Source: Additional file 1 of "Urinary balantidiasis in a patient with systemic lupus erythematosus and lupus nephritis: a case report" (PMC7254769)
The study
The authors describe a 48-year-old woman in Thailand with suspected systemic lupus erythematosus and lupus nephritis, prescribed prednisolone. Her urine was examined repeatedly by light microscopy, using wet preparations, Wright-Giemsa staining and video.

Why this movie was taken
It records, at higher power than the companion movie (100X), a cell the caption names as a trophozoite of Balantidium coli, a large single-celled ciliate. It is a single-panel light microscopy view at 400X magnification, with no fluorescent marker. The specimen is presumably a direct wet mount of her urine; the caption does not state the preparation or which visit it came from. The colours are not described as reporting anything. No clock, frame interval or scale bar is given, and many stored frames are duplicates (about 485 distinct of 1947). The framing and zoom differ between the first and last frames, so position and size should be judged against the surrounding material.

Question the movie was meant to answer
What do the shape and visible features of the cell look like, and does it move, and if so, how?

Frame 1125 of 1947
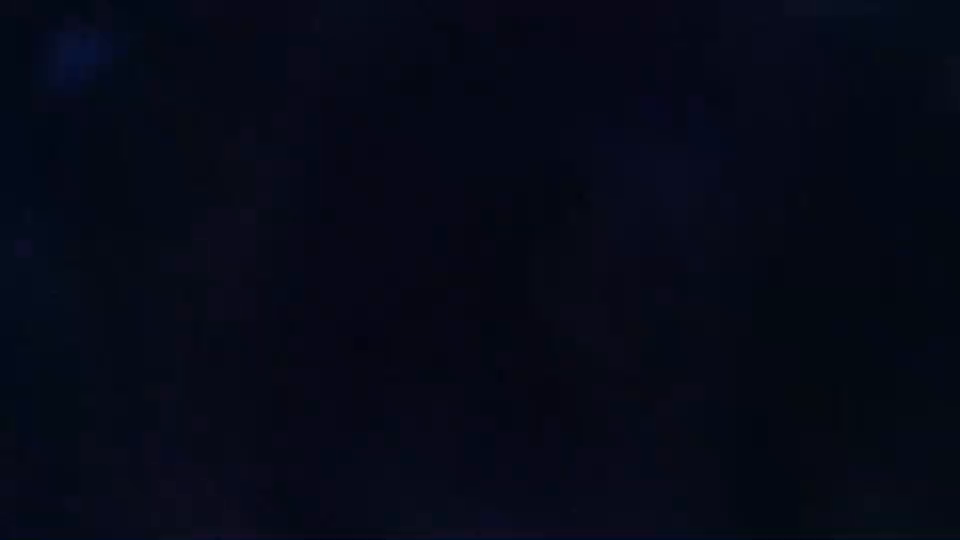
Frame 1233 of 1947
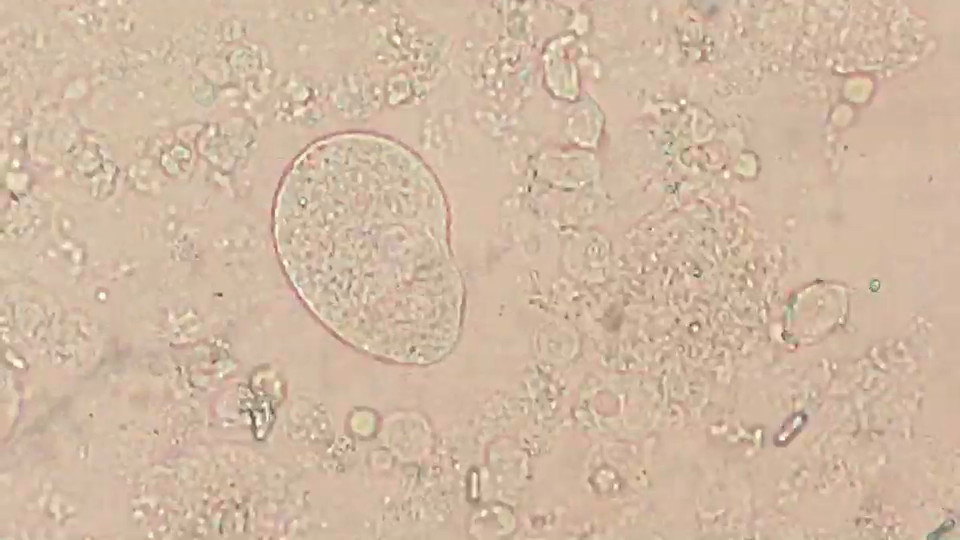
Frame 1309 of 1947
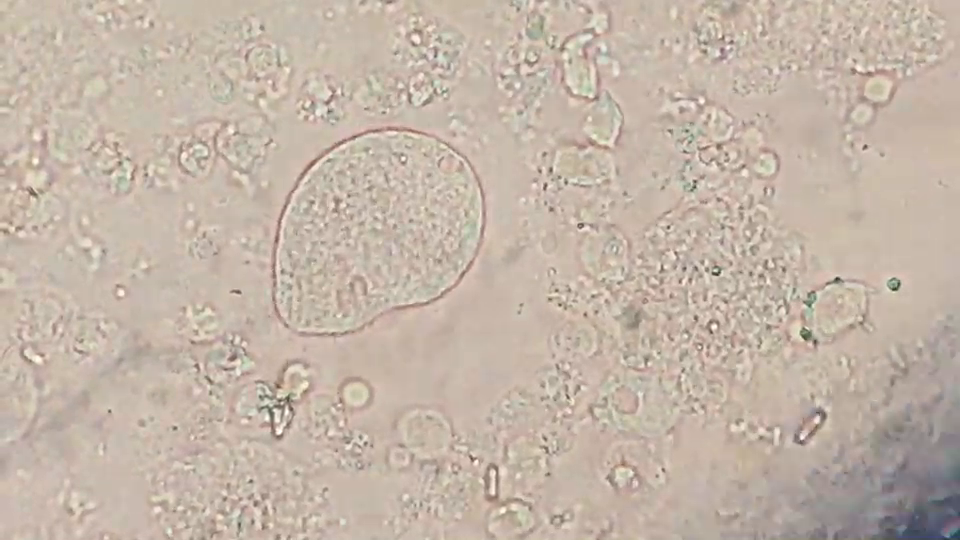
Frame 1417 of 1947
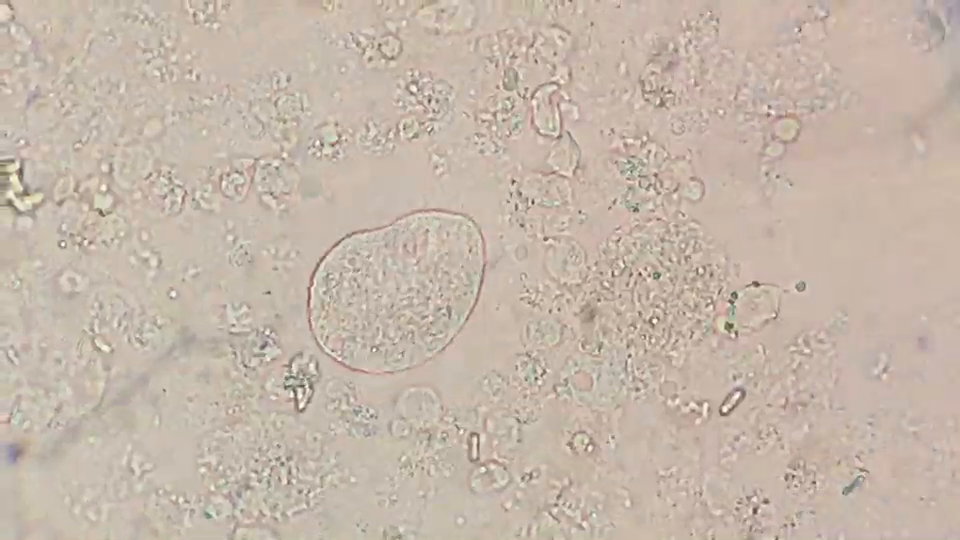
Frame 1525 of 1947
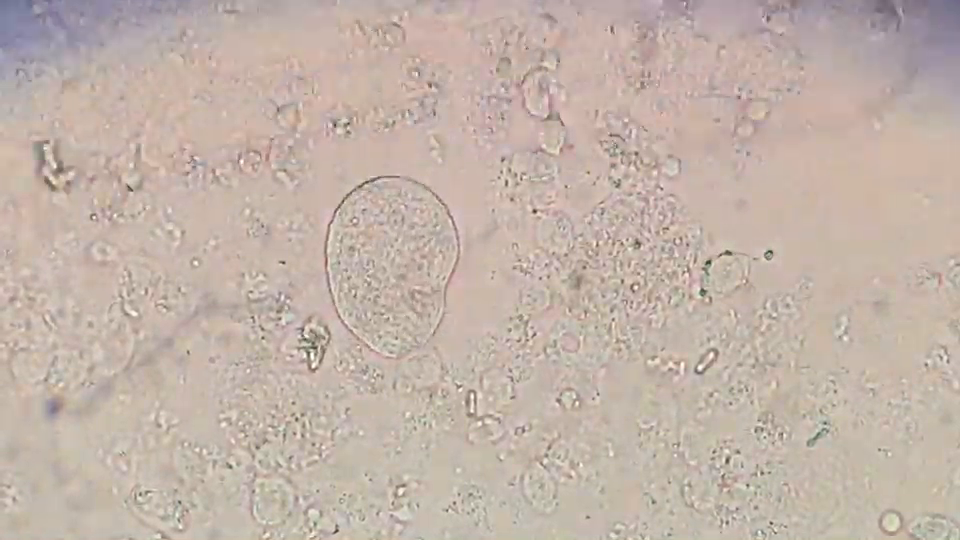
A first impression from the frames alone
One small cell travels more than the body length of the ciliate while its neighbours stay fixed. Frames show a small round cell beside the debris at 1309, a blurred disc behind the turning lobe at 1334, and a blurred disc near the row of fixed cells at 1389. It travels roughly one to one and a half lengths of the large cell and leaves focus, while other material stays put. Inference: a current with a vertical part, drag by cilia, a mucous link to the large cell, or motility of the small cell itself could do this. The earlier movement toward the lobe (81-165) raises the same question.

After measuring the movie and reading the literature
A turning ciliate drags one loose particle along
As a large ciliate from urine turns on the spot, one small loose sphere lifts away and travels around it in one of two close passes, while neighbouring material stays fixed; stirring by the cell's beating hairs is likely but was not tested.

One small smooth sphere, about a tenth of the ciliate's length, lies below the large cell as it turns clockwise almost on the spot. The claim is that this sphere travels while its neighbours stay put.

The movement is real, in one sphere. After registering shift and zoom, the sphere rests from frame 1209 to 1273, creeps from about 1277, then runs up the ciliate's left side to the row of fixed cells and fades. It covers 295 px net against a body about 245 px long, 1.2 body lengths; in the quoted frames alone, 0.96. Six fixed patches shift a median of 0.6-1.2 px. Its core darkens and its rim vanishes while neighbours stay sharp, so it also changed depth.

The evidence against a simple cause comes first. The same hollow passed the same sphere in the first rotation, at the same distance (0.22-0.31 body length), even after the lobe had touched it, and the sphere moved only about 11 px. Carriage happened in 1 of 2 passes. In the companion movie no sphere circles with a ciliate; one rod drifts 22.8 px, slowly.

The evidence for coupling is the phase. In all 9 measurable frames from 1309 to 1389 the sphere is within 16 degrees of the hollow in the ciliate's outline, as the hollow turns about 139 degrees and the sphere about 113; it then falls behind. This window was chosen after seeing the track. The sphere stays 39-76 px from the surface, so the body does not push it. When the ciliate nearly stopped turning (293-413) the sphere did not move, though the cell was then farther away.

The simplest reading is a loose passive particle, held in the first pass and freed in the second, then carried by fluid moved by cilia and rotation (about 65%). That it was held and then freed is inference. A strand, drift or buoyancy, and self-propulsion remain possible. No cilia, tracers or strand are resolved, and there is no clock, so mechanism is untested. That the hollow is the oral side rests on nearby striations and on the notch arrowed in Fig. 1d.

The paper, its one figure and captions describe rotary motion only. Ciliary transport of particles is well known in Vorticella and Stentor, and rare large jumps after close encounters in algae. What is left as new is one anecdote in Balantidium.

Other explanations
1. Unseen mucous or ciliary strand, about 15%. For: near-constant bearing to the hollow; in the first rotation the lobe pressed on the disc (gap 0 at 125-185). Against: no strand visible, gap varies 39-76 px, disc drops behind after 1389, and contact in the first rotation did not lead to carriage.
2. Drift, convection or buoyancy once freed, about 10%. For: depth change; a rod drifts in the other movie; first pass gave no carriage. Against: curved path around the cell and timing with its phase.
3. Motility of the small cell, about 6%. For: leaves focus; small first-rotation shift at 557-593 with the lobe far away; carriage in only one of two passes. Against: stationary for 60 frames, and within 1 px over about 257-545, starts on lobe passage, no flagellum seen.
4. Different discs, stage shift or zoom artefact, about 2%. Against: continuous track, static controls.
5. Direct pushing, about 2%. Seen as about 10 px in the first rotation; cannot act at the 39-76 px gap of the main travel.

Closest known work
Nearest: PMC6189993 (opened), Vorticella review: oral cilia draw particles over up to 450 um and make recirculating vortices between glass surfaces. Same: ciliate moving nearby particles in a thin mount. Differs: stalked feeder, measured with tracers. Left as new: only the species and the single sphere opposite the hollow of a turning cell.
PMC7017328 (opened): Stentor oral cilia make an 'alimentary vortex' drawing particles to the mouth, measured with beads.
PMC12854670 (opened): models and survey of feeding currents in attached and swimming ciliates.
PMC4992151 (opened): Chlamydomonas carries microparticles after rare close encounters, giving large jumps. Same: most particles unaffected, one large jump. Differs: small flagellate swimming past.
PMC10350665 (opened): another urinary B. coli case; spiral motion, ingested red cells; no particle transport in the passages read.
Three Balantidium and ciliate-flow searches and two later ones showed no paper on flow or particle transport around this species.

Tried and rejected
ORB/SIFT registration failed or was unavailable; replaced by scale-searched phase correlation. Different-disc and camera-shift explanations rejected. A first phase analysis crashed and was rerun. The idea that the hollow passing at about 0.3 body length is enough to carry the sphere was tested in the first rotation and rejected. A full rest control is missing: 293-413 is a pause in turning at a larger gap, and ciliary beat there is unknown. The fate of the sphere after about 1433 is unknown; its original slot looks empty at 1569-1945.

